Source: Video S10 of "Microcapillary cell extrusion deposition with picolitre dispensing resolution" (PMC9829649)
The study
The authors build a dispenser in which a piezoelectric actuator pushes a steel plunger, step by step, inside a pulled glass microcapillary. They load it with ink, suspended cells or dense cell pellets, and film what happens inside and just outside the tip.

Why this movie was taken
It is one of a set that compares how a pellet leaves tips of different openings with different numbers of plunger steps. The cells are 3T3 fibroblasts, centrifuged into a pellet without any carrier gel and back-filled into the capillary. Here the tip opening is about 85 µm in inner diameter, and plunger actuation is 100 steps. The dark vertical column entering from the top is the loaded tip, immersed in liquid (PBS, according to the methods). It is a single side view in ordinary light, with no fluorescent marker. Frame interval and scale bar are not given.

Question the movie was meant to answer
How do packed cells behave at the tip opening when the plunger is stepped, and how do they move in the surrounding liquid?

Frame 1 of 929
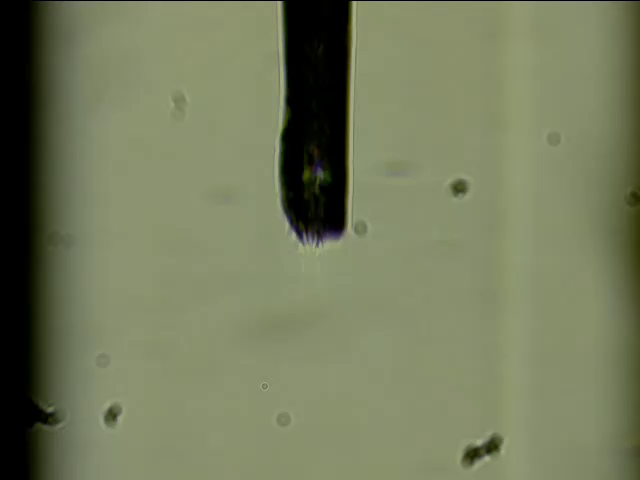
The system is a dense mass of 3T3 fibroblasts held in a glass tip, with no gel between them. These cells normally spread on a surface through integrin adhesions. Once detached, they round up as the contractile actin cortex pulls each one toward a sphere. Centrifugation has pressed such cells together, so the pellet should behave as a soft, crowded material: cells deform and slide past neighbours, held by friction and perhaps by leftover matrix, DNA from broken cells or cadherin contacts. Cadherins may be scarce: in other fibroblasts, lifting cells with trypsin/EDTA lowers N-cadherin, which recovers only with time [PMC7787963]. Each plunger actuation pushes this mass toward an opening about 85 µm wide, only a few cell diameters across. The experiment asks whether the cells leave as a cohesive plug, as clumps or singly, and whether the liquid carries them or they sink.

At present the pellet appears to be still confined. The lumen is nearly opaque down to its end, as expected if many cell layers scatter the light, and no cell column projects beyond the opening. The fine streaks at the rim could be glass-edge optics rather than cells. The round bodies outside are probably fixed to the chamber wall rather than free in the bath, because companion recordings made with the tip elsewhere, or with other tips, show the same bodies in the same arrangement. They therefore say nothing about this pellet's cohesion.

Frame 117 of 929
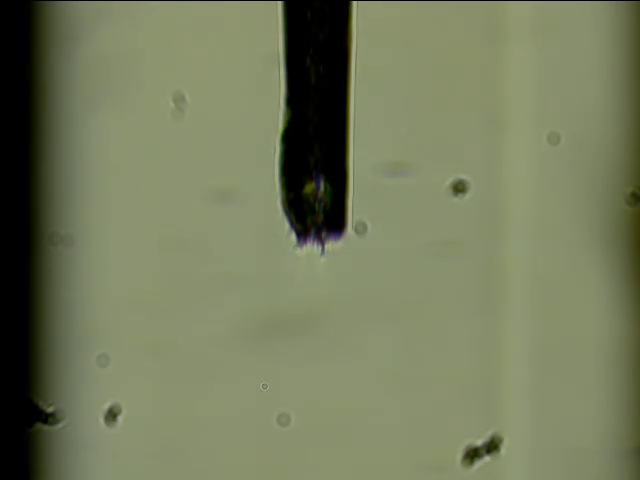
The pellet has taken its first push and yielded at the opening, locally rather than as a full-width plug. For about the first 45 frames nothing moves. Then, within a few frames, the lumen contents jolt: a bright patch just above the opening jumps toward it by about a third of the opening's width, and the streaks at the rim rearrange while the glass stays put. The streaks at the rim therefore cannot all be fixed glass-edge optics, as I suggested earlier; some must come from the moving contents. The sudden start suggests one plunger actuation, although the plunger itself is not in view.

The motion then dies away over some 40 to 50 frames, as expected if friction between cells and with the glass lets the squeezed mass relax slowly. During this relaxation a narrow projection lengthens beyond the opening, where contacts probably gave way most easily. It is about one cell long but thin, so it could be a cell squeezed and stretched between neighbours, or a strand of matrix or DNA from broken cells. Nothing has visibly detached.

The bodies outside do not move at all, but bodies fixed to the chamber cannot report whether liquid flows out.

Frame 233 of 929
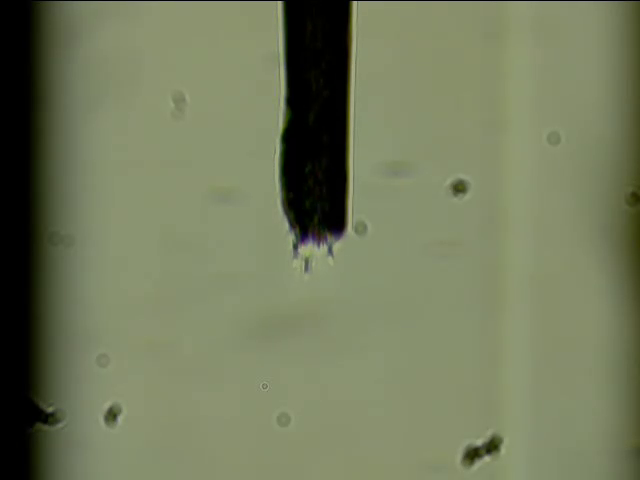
The pellet receives a second push and now yields at several points across the opening. Until about frame 171 the lumen contents are again still and only the first projection edges outward. Around frame 173 the whole front changes within a few frames: the contents jolt toward the opening once more, and prongs appear near both walls. Advance is therefore a burst followed by slow creep, probably because friction between cells and with the glass holds the mass between plunger actuations.

The first projection continues outward while shifting sideways, pausing briefly at the push and then going faster. A pale zone separates its dark piece from the rim from about frame 165, so it may already be a cell coming free, although pale, poorly resolved cells or a thin strand could still tether it. The dark prongs might also mark cell borders or stretched cells in a partly transparent bulge, since pale cells refract light.

Inside the tip, the brighter patch above the opening does not fade gradually: it drops sharply with the push, moves closer to the opening and then breaks up. Cells from behind are probably filling or compacting a looser region there.

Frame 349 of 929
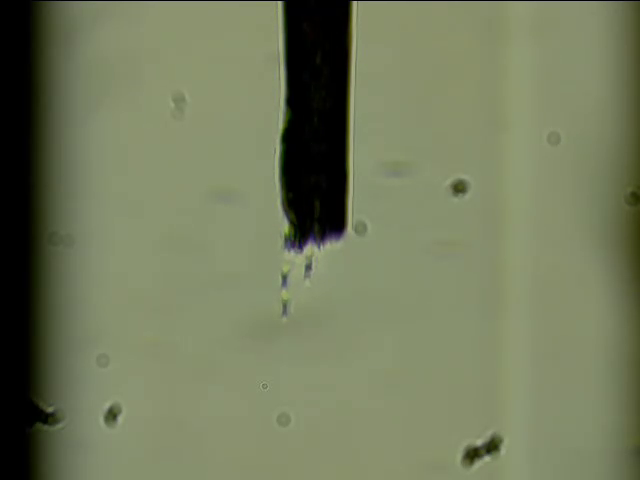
The pellet is now shedding cells singly or in very small groups instead of leaving as a plug. Clear liquid separates the former prongs, and each keeps its own dark core with pale ends. This argues against my idea that they were borders in one bulge; each is probably a single cell or tiny cluster, its image lengthened by refraction.

The leader and the wall-side unit line up in single file, then drift away from the rim together as the gap between them widens. The third follows more slowly. A weak adhesive or DNA strand might link the file, but none is resolved. All three speed up as they leave the tip; the leader more than doubles its pace. A jet would slow as it spreads, so outflow is not driving them. Liquid or wall drag near the glass may slow cells there, and sinking or a bath current may carry them farther out. They also slide toward the same side.

A third push begins abruptly at about frame 311. Within some 20 frames the pellet front bulges out on that side, while the opposite side barely advances, so friction or packing probably differs across the opening. The push does not propel the freed cells: for a few frames the two farther ones slow and the nearest one moves slightly back toward the tip, perhaps in liquid circulating around the emerging bulge.

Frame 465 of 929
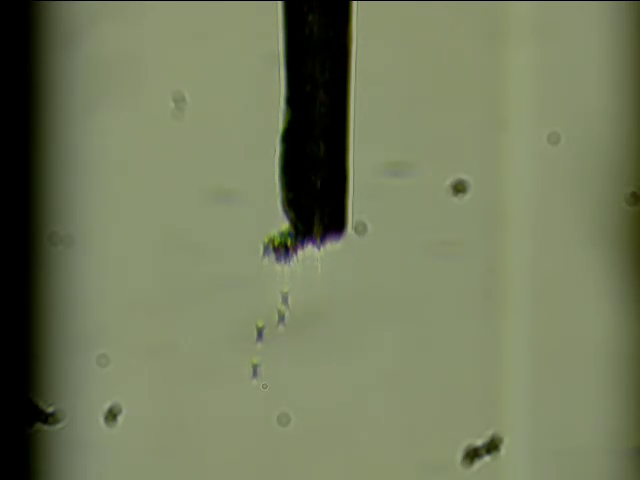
The pellet now yields in two ways: a few cells come away and travel freely, while a larger mass emerges together on one side. Between pushes that mass only reshapes slightly. A fourth push begins at about frame 433, and the mass then swells past the glass wall and slightly back along its outer face, adding roughly half again to the area of cells outside within about 25 frames. Its cells stay packed, so their contacts, perhaps reinforced by matrix or DNA, probably still exceed the local pull. The opposite side hardly moves, which supports uneven resistance across the opening.

The third unit I described separates into two bodies, so it was a small cluster rather than one cell. Faint pale streaks trail beneath the front; they could be strands, but refraction is also possible.

The shed cells keep gaining speed with distance from the tip, and those nearest it are slowest. This argues against a jet. A cell sinking in open, still liquid would soon hold one speed, so a bath current that strengthens away from the glass probably contributes too. The gap between the leading two widens simply because the leader is farther out, without needing size or density differences. Their shared sideways drift, toward the bulging side, also fits a current. The new push changes their pace little.

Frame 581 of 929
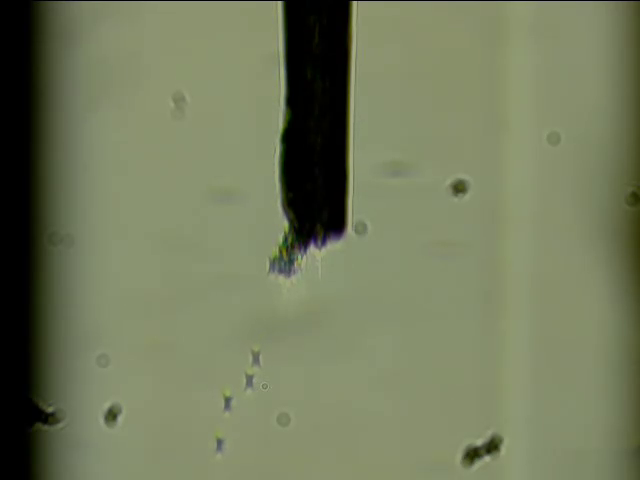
The emerged mass is now sagging and stretching, as a cohesive but yielding material would. Its outer shoulder, which had curled up along the glass, turns downward, and its lower edge descends gradually. Until about frame 549 no new cells emerge, so this reshaping is the mass yielding under sinking or drag rather than under the plunger. A fifth, smaller push at about frame 551 then moves the root forward and draws the connection out into a looser neck with light gaps between its cells, so cell contacts are probably slipping or breaking one by one. The mass has not detached. In the same interval the freed cells travel about five times as far as its lower edge, so the remaining contacts, or DNA and matrix strands, must still be holding it back. Across the opening, one small prong lengthens slightly above a faint streak while the opposite rim barely moves.

The four shed cells continue to speed up, and at any given distance from the tip they move at nearly the same pace. The file spreads because the leader is farther out, not because it is larger. Their sideways drift rises in step with their descent, so a current or a tilted sinking direction could explain it. Tilt is the less likely: in a companion recording from the same camera position, a cell near the bottom of the field descended with almost no sideways drift.

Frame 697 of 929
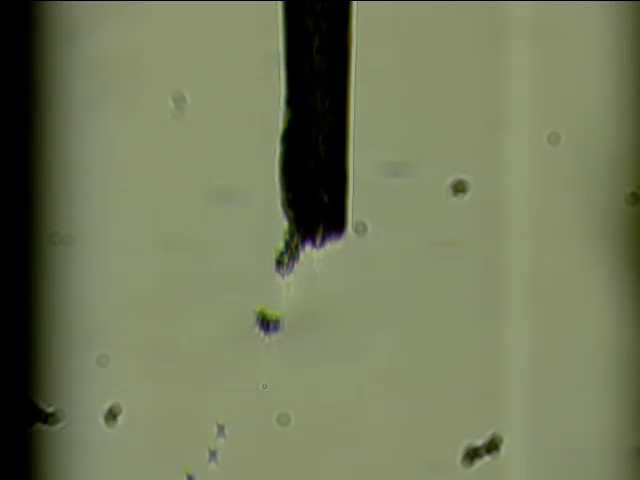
The emerged mass has now broken within itself, releasing a clump of several cells and leaving a stump still attached to the pellet. The break follows the last push by about 45 frames: a gap opens near frames 597 to 610 and widens, so failure begins where the neck was already loosening. The stump does not spring back; it narrows and creeps further out, behaving more like a viscous, slipping cell pack than a stretched elastic tissue. From about frame 630 until the last few frames of the interval the lumen contents are still, so the creep continues without a visible push.

The clump speeds up smoothly as it moves away and reaches the pace of the freed single cells far ahead of it. Those cells had moved more slowly when they were this close to the tip, so at equal distance the clump is the faster. No tether is needed to explain its slow start. This fits some sinking, which favours a clump over a single cell. Pale threads trail from the stump into the gap, consistent with DNA or matrix strands, though refraction could mimic them.

The clump pulls in to a rounder outline, probably as its cells settle against one another. The opposite rim still hardly advances.

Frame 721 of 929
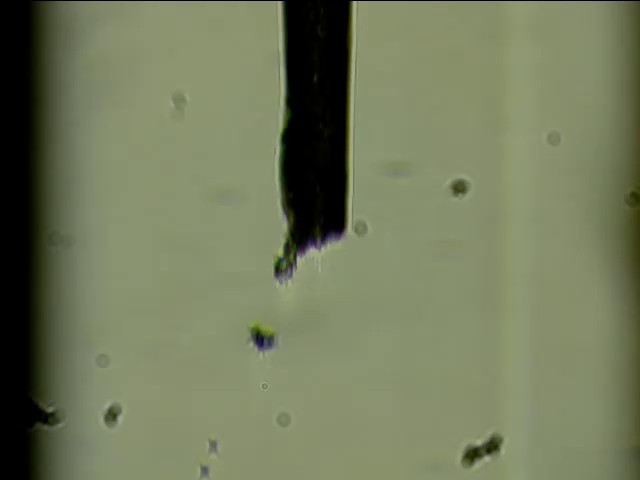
The pellet receives a sixth push, and the stump is fed while the released clump travels on as a stable unit. The push begins at about frame 695 to 697, after some 65 still frames: the lumen contents jolt and cells shift in the stump's root. The stump's free end descends at about two-fifths of the clump's pace and its connection to the pellet thins, so cells are probably slipping past one another there. A lighter patch opens inside its swollen end, suggesting looser packing, but nothing further detaches. Along the neighbouring front, a pale notch partly fills as the push drives cells into it; the far rim stays nearly fixed.

The clump keeps its compact shape and happens to match the two visible single cells in pace, but they are much farther from the tip, where everything moves faster. At this distance single cells moved about a quarter more slowly. Sideways, the clump drifts no faster than single cells did here. A current would carry both alike, whereas sinking favours the clump, so both probably act. A compact clump sinking freely should outrun single cells by more than this, which suggests that the current supplies much of the descent or that the packing is loose. Pale threads below the stump do not visibly bridge the gap.

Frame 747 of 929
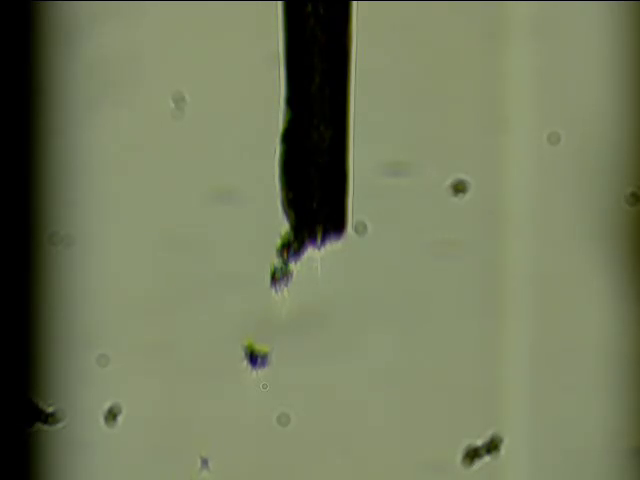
The stump is now being fed from behind: a second packet of cells bulges out beside the glass wall, above its swollen end. The neck, which I had read as simply thinning, becomes a beaded chain, with the new lobe joined to the older end by a narrow waist. This builds in stages as the motion from the recent push dies away, with a small surge near frame 737, so stress left in the pack is probably still driving cells along this low-resistance side. They seem to yield in small packets, held together by contacts or strands. The waist may mark the next break, but nothing detaches yet.

The stump's end, and the pale threads below it, creep down at a little under half the clump's pace. The clump keeps its compact shape and is now slightly faster than the remaining visible single cell, although that cell is farther from the tip. Sinking as well as a shared current therefore remains likely.

Along the rest of the front, the pale notch has reopened, so its earlier filling was not lasting cell advance. The far rim remains fixed.

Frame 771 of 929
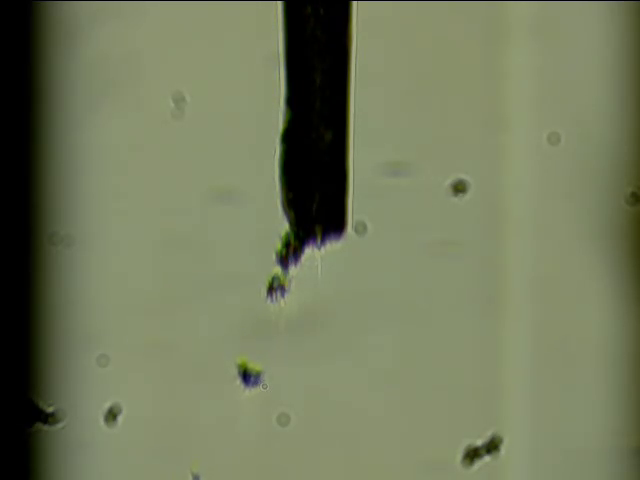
The next packet is now being isolated at the waist I marked as a possible break. The stump's older end hangs below a pale, thinned junction, with a narrow dark bridge left on its inner side. The fed lobe behind it keeps advancing and merges with the neighbouring front into a broad, tapered root. The lumen contents have become nearly still again, so this drawing out is mostly relaxation and downward pull rather than a fresh push, while the few contacts at the waist stretch or slip. The end descends steadily at roughly half the clump's pace or slightly more; the bridge may restrain it, but it is also nearer the tip, where freed units move slowly too. Nothing has detached. The pale threads beneath it travel along.

The clump keeps its shape and nears a small ring-like body that does not move, probably one fixed to the chamber. The remaining single cell leaves view, and the clump is now about a fifth faster than it. The far rim stays fixed.

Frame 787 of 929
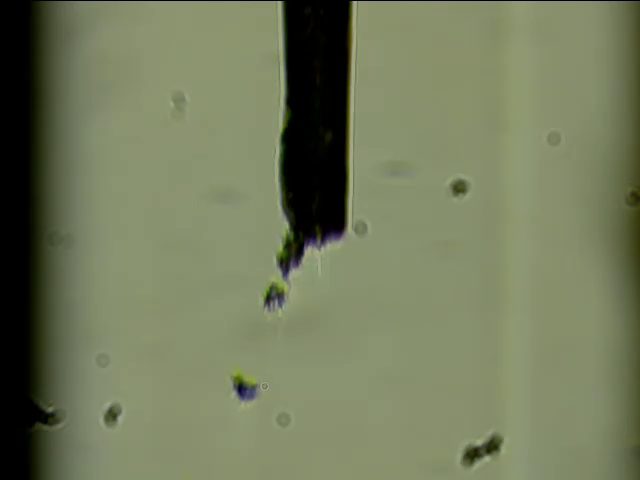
The old stump end is now parting from the pellet at its waist, making it the second clump of several cells to come away here. The dark bridge on its inner side thins until pale liquid lies between it and the fed lobe, which is drawn to a point. A fine line still runs from that point along the packet's inner flank, perhaps the last strand of DNA or matrix, so I would not call it free.

The packet descends steadily, with no jump as the bridge fails, at about two-thirds of the first clump's pace, slightly faster relative to it than before. This fits contacts slipping apart gradually rather than stored elastic tension snapping. The lobe does not recoil; its tip creeps outward, much as the earlier stump did. Repeated necking suggests the pellet sheds cohesive packets, not only single cells.

The first clump stays compact and keeps its pace and sideways drift past the motionless ring-like body. The far rim stays fixed.

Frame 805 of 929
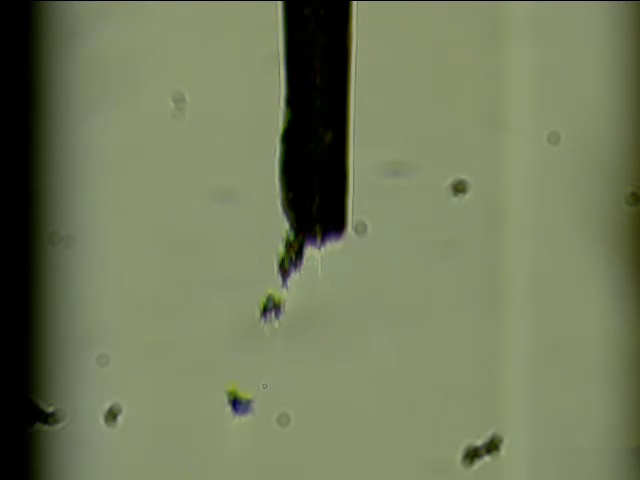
The second packet is now almost on its own. It descends at about three-quarters of the first clump's pace, and liquid widens between it and the pointed lobe above. The fine line along its inner flank is no longer clear, though a faint pale trace remains. The last strand has probably slackened or parted. The remaining lag needs no tether: the first clump, of similar image size, moved at much the same pace when it was this close to the tip.

Inside the packet, a pale cleft makes its lower side more arch-like, so its cells are probably rearranging while contacts near the top hold them together.

The lobe left behind draws into a longer, narrower wedge, its tip advancing at about half the packet's pace. The lumen contents are still, so its cells are probably sliding past one another under downward pull and remaining stress, repeating how the earlier stump yielded. Nothing further detaches. The first clump stays compact and keeps its sideways drift, and the far rim remains fixed.

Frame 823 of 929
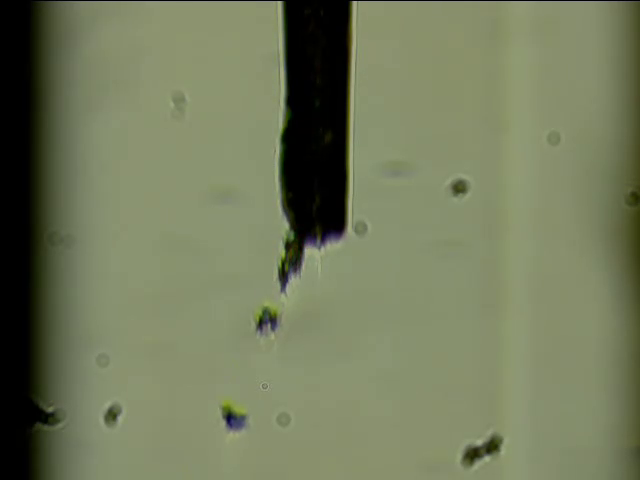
The pellet is between pushes and between sheddings: the second packet travels away as a unit while the lobe behind it continues to draw out. The packet covers about four-fifths of the first clump's distance, slightly more than before, and is gaining speed as it moves away from the tip. At equal distance it is at least as fast as the first clump was, so its lag reflects position rather than smaller size, looser packing or a tether. A pale trace still runs from the lobe's point toward it; this could be a slack strand or refraction.

The packet keeps its arch and pale cleft without collapsing or turning, so its remaining contacts hold and the surrounding liquid probably exerts little shear. Both clumps shift toward the same side, the nearer one a little less, consistent with a shared current that strengthens away from the tip.

The lobe's tip advances at about half the packet's pace, and a second, shorter point on its inner side also creeps downward. Cells are therefore probably sliding along more than one file, though no new waist has formed. The far rim stays fixed.

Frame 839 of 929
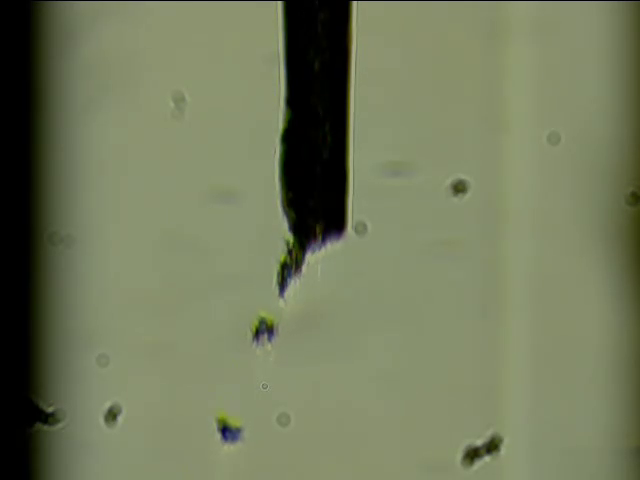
The pellet takes a seventh push, which drives cells from its middle front into the lobe rather than feeding it only along the glass wall. The jolt begins at about frame 828, after a long still period, and within some ten frames the sharp corner between lobe and front fills into a slope, and the small central prong blends into it while the far rim stays fixed. Cells next to the yielding side are probably dragged or pushed along with their neighbours, so shear spreads inward from the easy path. An earlier notch filled and then reopened, so this may not last.

Within the lobe, paler gaps lengthen between an outer and an inner file, and the outer point advances at about half the second packet's pace, with no jump at the push. Contacts between the files are probably slipping, and the outer file could become the next packet, though no clear break has formed.

The packet covers about four-fifths of the first clump's distance and keeps its arch. Neither freed body visibly changes pace at the push, so what leaves the tip does not propel them as a jet.

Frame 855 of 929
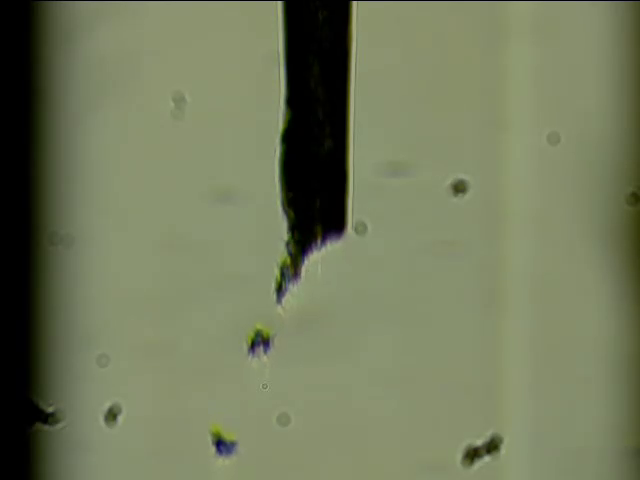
The pellet is relaxing after the push by slow internal sliding, and no new packet has separated. The lobe's outer point advances at about half the second packet's pace, as before, and its shorter inner point now descends by a similar amount. The two files are therefore moving out nearly together, so I probably leaned too far toward the outer file leaving alone. Paler gaps still divide them, so their contacts look loosened but not broken.

The slope between lobe and middle front persists and looks a little smoother, which supports cells there being driven toward the yielding side. The far rim stays fixed.

The pale trace below the lobe travels with its point and does not visibly bridge to the packet. Similar traces hang beneath the packet's two lower ends, so refraction or pale cell ends now seem at least as likely as a tether. The packet keeps its arch and now covers about nine-tenths of the first clump's distance, closing its lag as it gets farther from the tip. Both still drift sideways together, so their internal contacts hold in gentle flow.

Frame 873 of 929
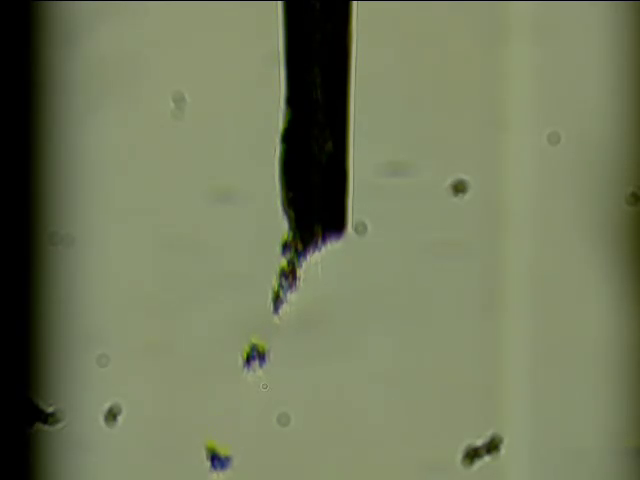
The lobe is now necking as a whole, and the pellet is preparing its third packet on this side. Early in the interval a pale notch opens on the lobe's outer flank just below the glass, then deepens. It leaves the two files hanging from a narrow, darker bridge on their inner side, while a small new bulge of cells appears above the notch. Both files lie below this waist and descend together, which supports the view that they will leave as one packet. The bulge repeats the earlier beaded pattern, in which cells fed from behind fill in as contacts ahead slip.

The lobe's outer point now covers roughly three-quarters of the second packet's distance, up from about half, so the bridge is probably weakening. Nothing has detached.

The sloping middle front still runs into the lobe's root, but the far rim stays fixed, so recruitment remains local. The second packet keeps its arch and its slight lag behind the first clump, suggesting that contacts inside released packets outlast those at the waist.

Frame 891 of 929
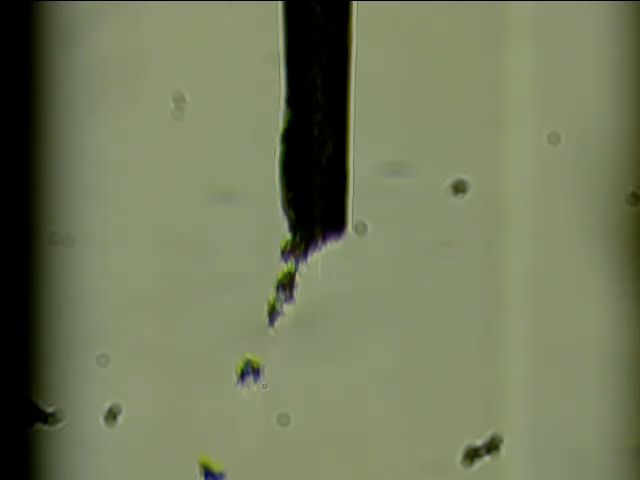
The third packet is now held by little more than a fringe of cells or strands at the waist. Pale liquid spreads inward from the outer notch, and the dark inner bridge thins gradually to a narrow link, so contacts there are probably slipping one after another. The packet's outer point now covers about nine-tenths of the second packet's distance, up from three-quarters. The cell bulge above the waist broadens and creeps out at less than half that pace, without recoil. This again suggests viscous yielding rather than elastic snapping, but the packet is not clearly free.

Within the packet, the gap between the two files also widens as the outer one slides slightly farther sideways, leaving only thin pale links. I was too confident that they would leave as one: they may part from each other during or after release.

The second packet keeps its arch as the first clump begins leaving view. The far rim stays fixed, so release remains confined to the yielding side.

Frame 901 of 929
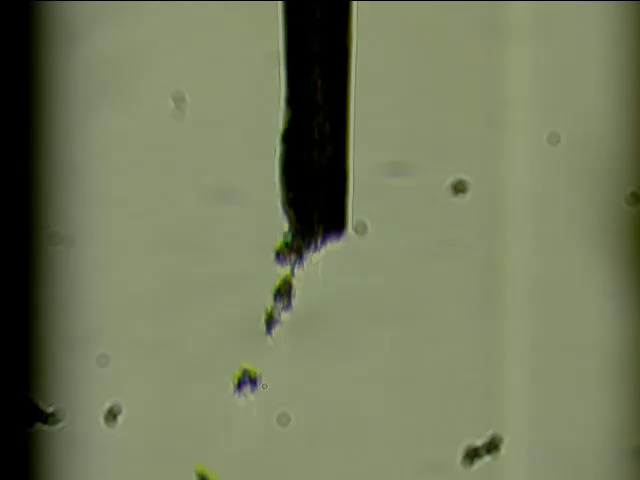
The third packet is still tethered while a small surge at the rim swells the bulge above it. Near frames 893 to 900 the pellet shifts again, more weakly than in a full push: the bulge swings outward and rounds up, and the area of attached cells grows. This could be a small plunger movement, or stored stress from the last push being released as cells slip. A pale spot opens late on the bulge's upper flank, beside the glass, so cells there may be loosening from the pellet. That would repeat the beaded pattern, though it could be a pale cell.

Clear liquid now crosses most of the waist, but a thin dark link on the inner side persists and lengthens, consistent with a stretched cell or a DNA or matrix strand. The packet still covers roughly four-fifths to nine-tenths of the second packet's distance, so the link probably resists only weakly.

The packet's two files descend almost equally and their gap barely changes, so my suggestion that they are parting gains no support here. The second packet keeps its arch, and the far rim stays fixed.

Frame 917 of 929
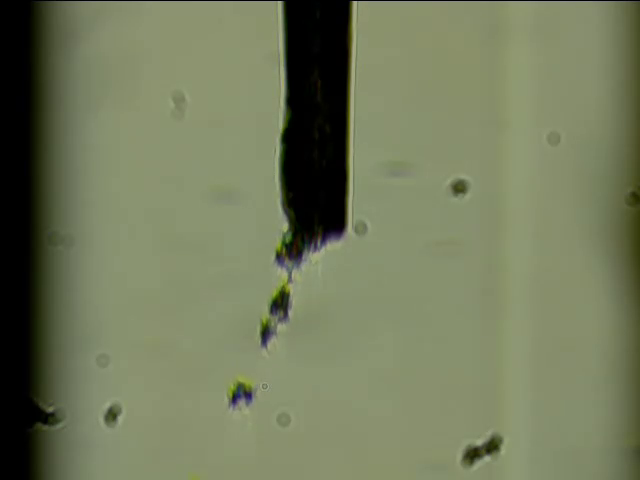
The third packet is still leaving by drawing out its last connection, while its leading end now keeps up with the second packet, covering about the same distance. Its leading end advances more than its trailing end, which tapers toward the dark link, so the link probably still drags on the last cells. The link lengthens into a short stalk below the pellet and at most just touches the packet. It is probably a stretched cell or a matrix or DNA strand, and could soon stay behind with the pellet.

The small surge has died away and the lumen contents are still. The bulge and the inner point beside it now converge on this stalk in a funnel shape, as if neighbouring cells are being drawn into one new root. The bulge's outer part barely descends and its outward swing has stalled, and the pale spot beside the glass has not clearly grown, so its isolation as the next unit gains little support.

The packet's two files and the second packet's arch stay intact. The far rim remains fixed.

